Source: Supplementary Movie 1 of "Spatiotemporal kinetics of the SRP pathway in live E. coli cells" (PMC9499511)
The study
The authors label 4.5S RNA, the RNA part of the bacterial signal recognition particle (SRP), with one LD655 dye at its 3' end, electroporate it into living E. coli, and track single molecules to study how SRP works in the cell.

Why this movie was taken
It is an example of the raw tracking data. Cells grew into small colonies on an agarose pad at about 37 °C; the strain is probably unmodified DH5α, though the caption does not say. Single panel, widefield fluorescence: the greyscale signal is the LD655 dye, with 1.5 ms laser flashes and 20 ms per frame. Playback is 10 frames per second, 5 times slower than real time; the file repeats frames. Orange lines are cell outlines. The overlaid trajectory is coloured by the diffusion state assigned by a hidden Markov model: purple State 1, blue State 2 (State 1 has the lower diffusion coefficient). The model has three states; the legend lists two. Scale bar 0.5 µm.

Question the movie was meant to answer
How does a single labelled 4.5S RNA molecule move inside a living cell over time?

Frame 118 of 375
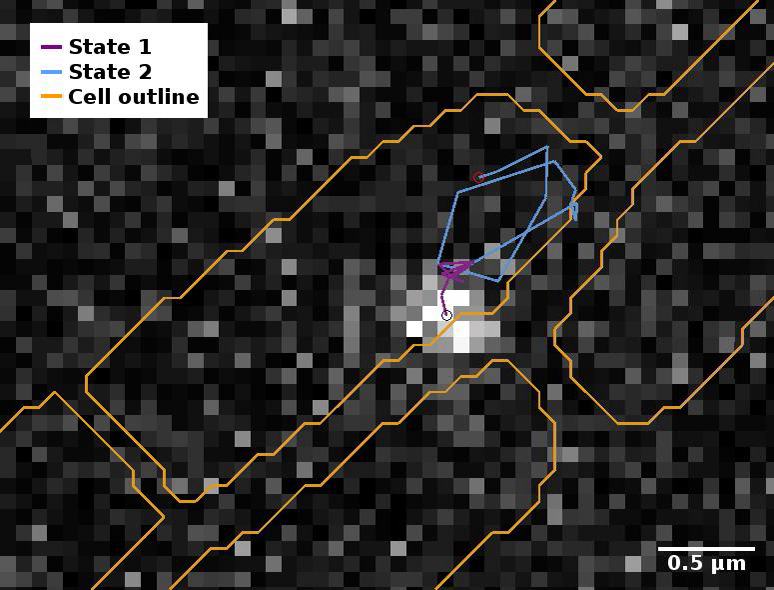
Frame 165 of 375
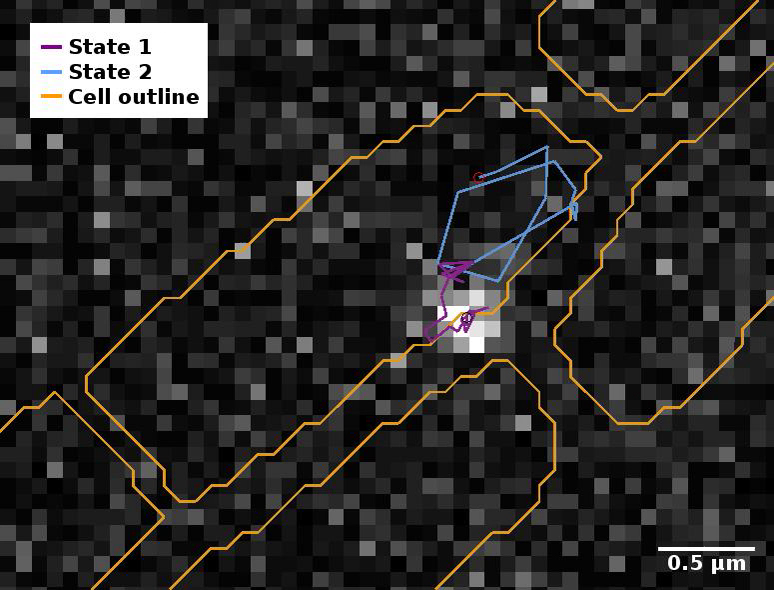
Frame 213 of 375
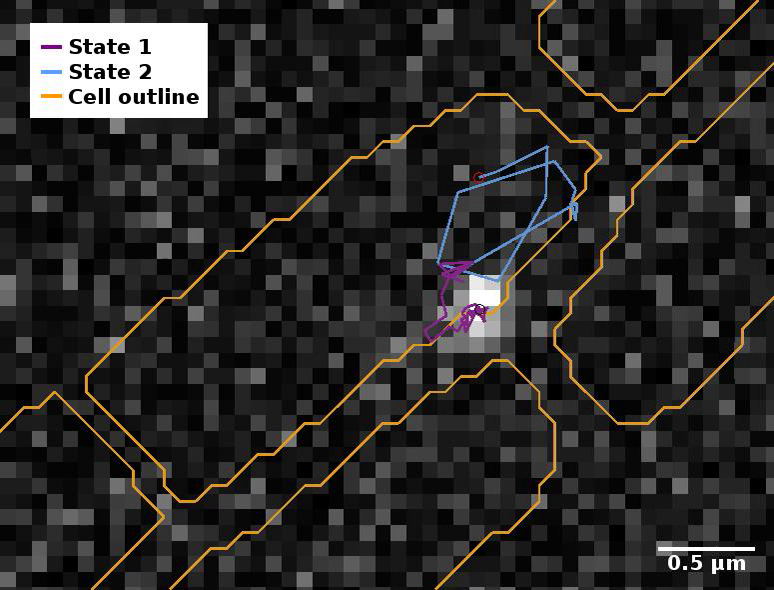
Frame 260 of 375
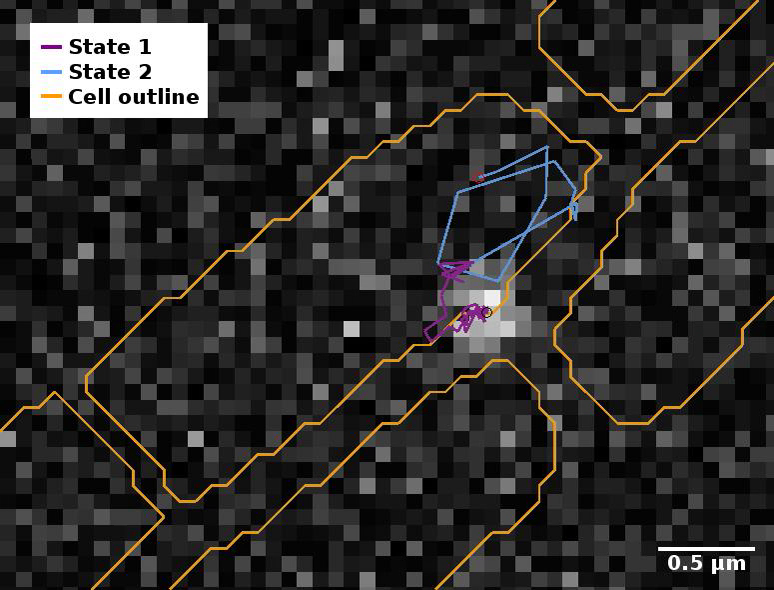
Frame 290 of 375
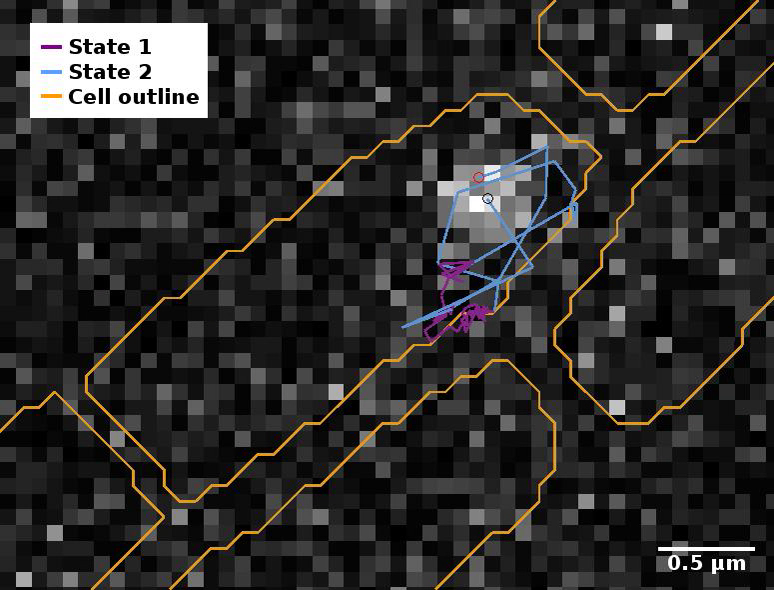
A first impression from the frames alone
The wall-held 4.5S RNA creeps, then locks: State 1 may contain at least two mobility modes. Seen: after reaching the wall (frames 118-128) the RNA first shuffles along roughly 0.3 µm of outline (frames 128-171), with a net shift toward the nearer pole. It then narrows its range, and from about frame 202 to 266 (roughly 0.5 s) it stays at one spot within localization error. The model draws all of this as one State 1. Established: SRP targeting has ordered steps (ribosome binding, FtsY docking, transfer to SecYEG), and many single inner-membrane proteins diffuse faster than this locked phase. Inference: creep followed by lock could be a mobile SRP-ribosome-FtsY complex searching the membrane and then joining a restrained translocon or membrane polysome. If so, a single State 1 would hide a kinetic step in targeting. Noise, one atypical molecule, or gradual nonspecific sticking could look the same.

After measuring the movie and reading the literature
Labelled SRP RNA creeps along membrane, then stops
In the only track available, one tagged molecule of the bacterial protein-targeting RNA moved slowly beside the cell's side wall for about 0.4 seconds and then stayed at one spot for about 0.7 seconds before leaving, although the authors' model drew both phases as a single state.

This rests on 1 of 1 molecule in the only movie. Whether other molecules do the same, and whether it depends on FtsY or SecYEG, could not be tested.

Signal recognition particle (SRP) carries ribosomes making membrane proteins to a membrane channel, the SecYEG translocon, with the help of its receptor FtsY. The movie follows one SRP RNA. The first reader saw it creep at the side wall and then stop, while the authors' model draws one slow state.

The observation holds. The file contains 150 real images at 20 ms. Two position readouts agree within about 7 nm after a 4-6 nm offset; simulated fits put the error near 14 nm. In frames 123-171 the molecule ranges over about 300 nm, with D of 0.03 um2/s. From about frame 173-180 to 266, about 0.7 s, its spread is about 20 nm and D is below 0.003. One free-diffusion mode is rejected: 0 of 60 simulations match, also when the first images at the wall are dropped. Width and brightness are steady.

Several measurements limit this. Much of the shift comes in the first five images, and from frame 135 to 171 the confidence interval for D (0.002-0.029) touches the lock's limit. From frame 123 a single elastic tether fits slightly better than capture. From frames 128 and 135 capture wins, by more than in any of 40 simulations. The data do not show whether mobility fell or the molecule became confined; confinement fits better. Motion in the cell interior is too poorly measured to say whether reaching the wall slowed the molecule.

The mechanism is inference. Search, docking and release would give this order, but a membrane-held polysome would look the same. The exit is not clean either: the paper's bar goes fast, briefly slow, then fast again.

The source paper prints this track as one unbroken slow bar. It says State 1 may hide two or more biological states, finds components from 0.003 to 0.15 um2/s, and proposes a membrane search or wait for a vacant translocon. Its membrane-arrival figure shows positions, not mobility over time. The nearest other paper, on Shewanella, assigns static and medium-mobile SRP to translocon-engaged and searching complexes.

What remains is one measured example of a step the authors suspected and did not resolve. The test is to align existing slow episodes to wall arrival and ask whether late mobility is consistently lower.

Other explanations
1. One continuous tether relaxing to its anchor. For: from frame 123 it fits better than two-D switching and about as well as capture (-366.1, -358.8, -365.6). Its error of 14.7 nm matches the simulated 14 nm, whereas two-D switching needs 19 nm. Against: it starts about 0.28 um from an anchor whose resting spread is 24 nm (inference from the a check fit), and it loses from frames 128 and 135 in 0 of 40 simulations each. Likelihood 0.12; it would remove the ordered two-step reading.
2. Same short-time D, confined later, instead of a lower D. The capture model keeps one D and fits better than two-D switching from frames 123, 128, 135 and 150. So the reader's "two mobility modes" is not unique and may be the wrong form. It is a variant of the best explanation; about 0.5 within it.
3. Ribosome heterogeneity: not membrane-bound at first, then part of a larger or membrane-held polysome. For: the authors expect a continuum of ribosome-bound diffusion. Against: none decisive; the change is abrupt. Likelihood 0.3; compatible with two real phases.
4. Nonspecific sticking. Against: overexpressed unlabelled RNA put about 90% in the free state and the authors infer little unspecific binding; this molecule leaves. Untested for this molecule. Likelihood 0.05.
5. Tracking, focus or bleaching artefact. Against: two readouts agree, width and brightness steady. Stage drift cannot be tested. Likelihood 0.03.
6. Chance within one free-diffusion mode. Against: 0 of 60 simulations per fit. The episode was chosen after it was seen, which those p values do not correct for. Likelihood below 0.05.

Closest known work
Nearest: PMC8120034 (opened, passages). Shewanella Ffh, FtsY and ribosomes have static, medium and fast fractions; the static one is mostly at the membrane and assigned to complexes at translocons, the medium one to complexes in search of them. It maps tracks that switch between confined and free motion. Left as new here: one error-corrected example, in E. coli RNA, of mobile then fixed inside one binding event (n = 1).
PMC9499511 (source, opened): same track; suspects sub-states in State 1 and proposes search then docking, without measuring time-ordered mobility.
PMC5533587 (opened, passages): purified FtsY on lipid bilayers, Dynamic then SRP-induced Stable binding. In vitro, defined by dwell time.
PMC7809386 (opened, passages): E. coli SecA has 0.21 um2/s and immobile membrane populations, the latter read as active holotranslocon. Different protein.
PMC10930709 (opened, passages): B. subtilis SecA has mobile, ribosome-bound and static translocon fractions. Different protein and species.
PMC11725819 and PMC8986856: search entries only, not opened.

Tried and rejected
Repeated frames as the cause of the lock: removed before tracking. First Gaussian fit locked onto the legend box and was discarded. A first outline extraction failed and was redone. A first likelihood run returned nothing and was rerun in a faster form. Simple two-D switching as the only description: a single tether fits better from frame 123. The first images at the wall as the sole source: a change remains from frames 128 and 135, and capture still leads from 150. Focus change: spot width steady. My earlier statement that reaching the wall did not slow the molecule is withdrawn, because the interior D has a confidence interval from about 0 to 0.10. Stage drift cannot be tested, since the outline is a static overlay.

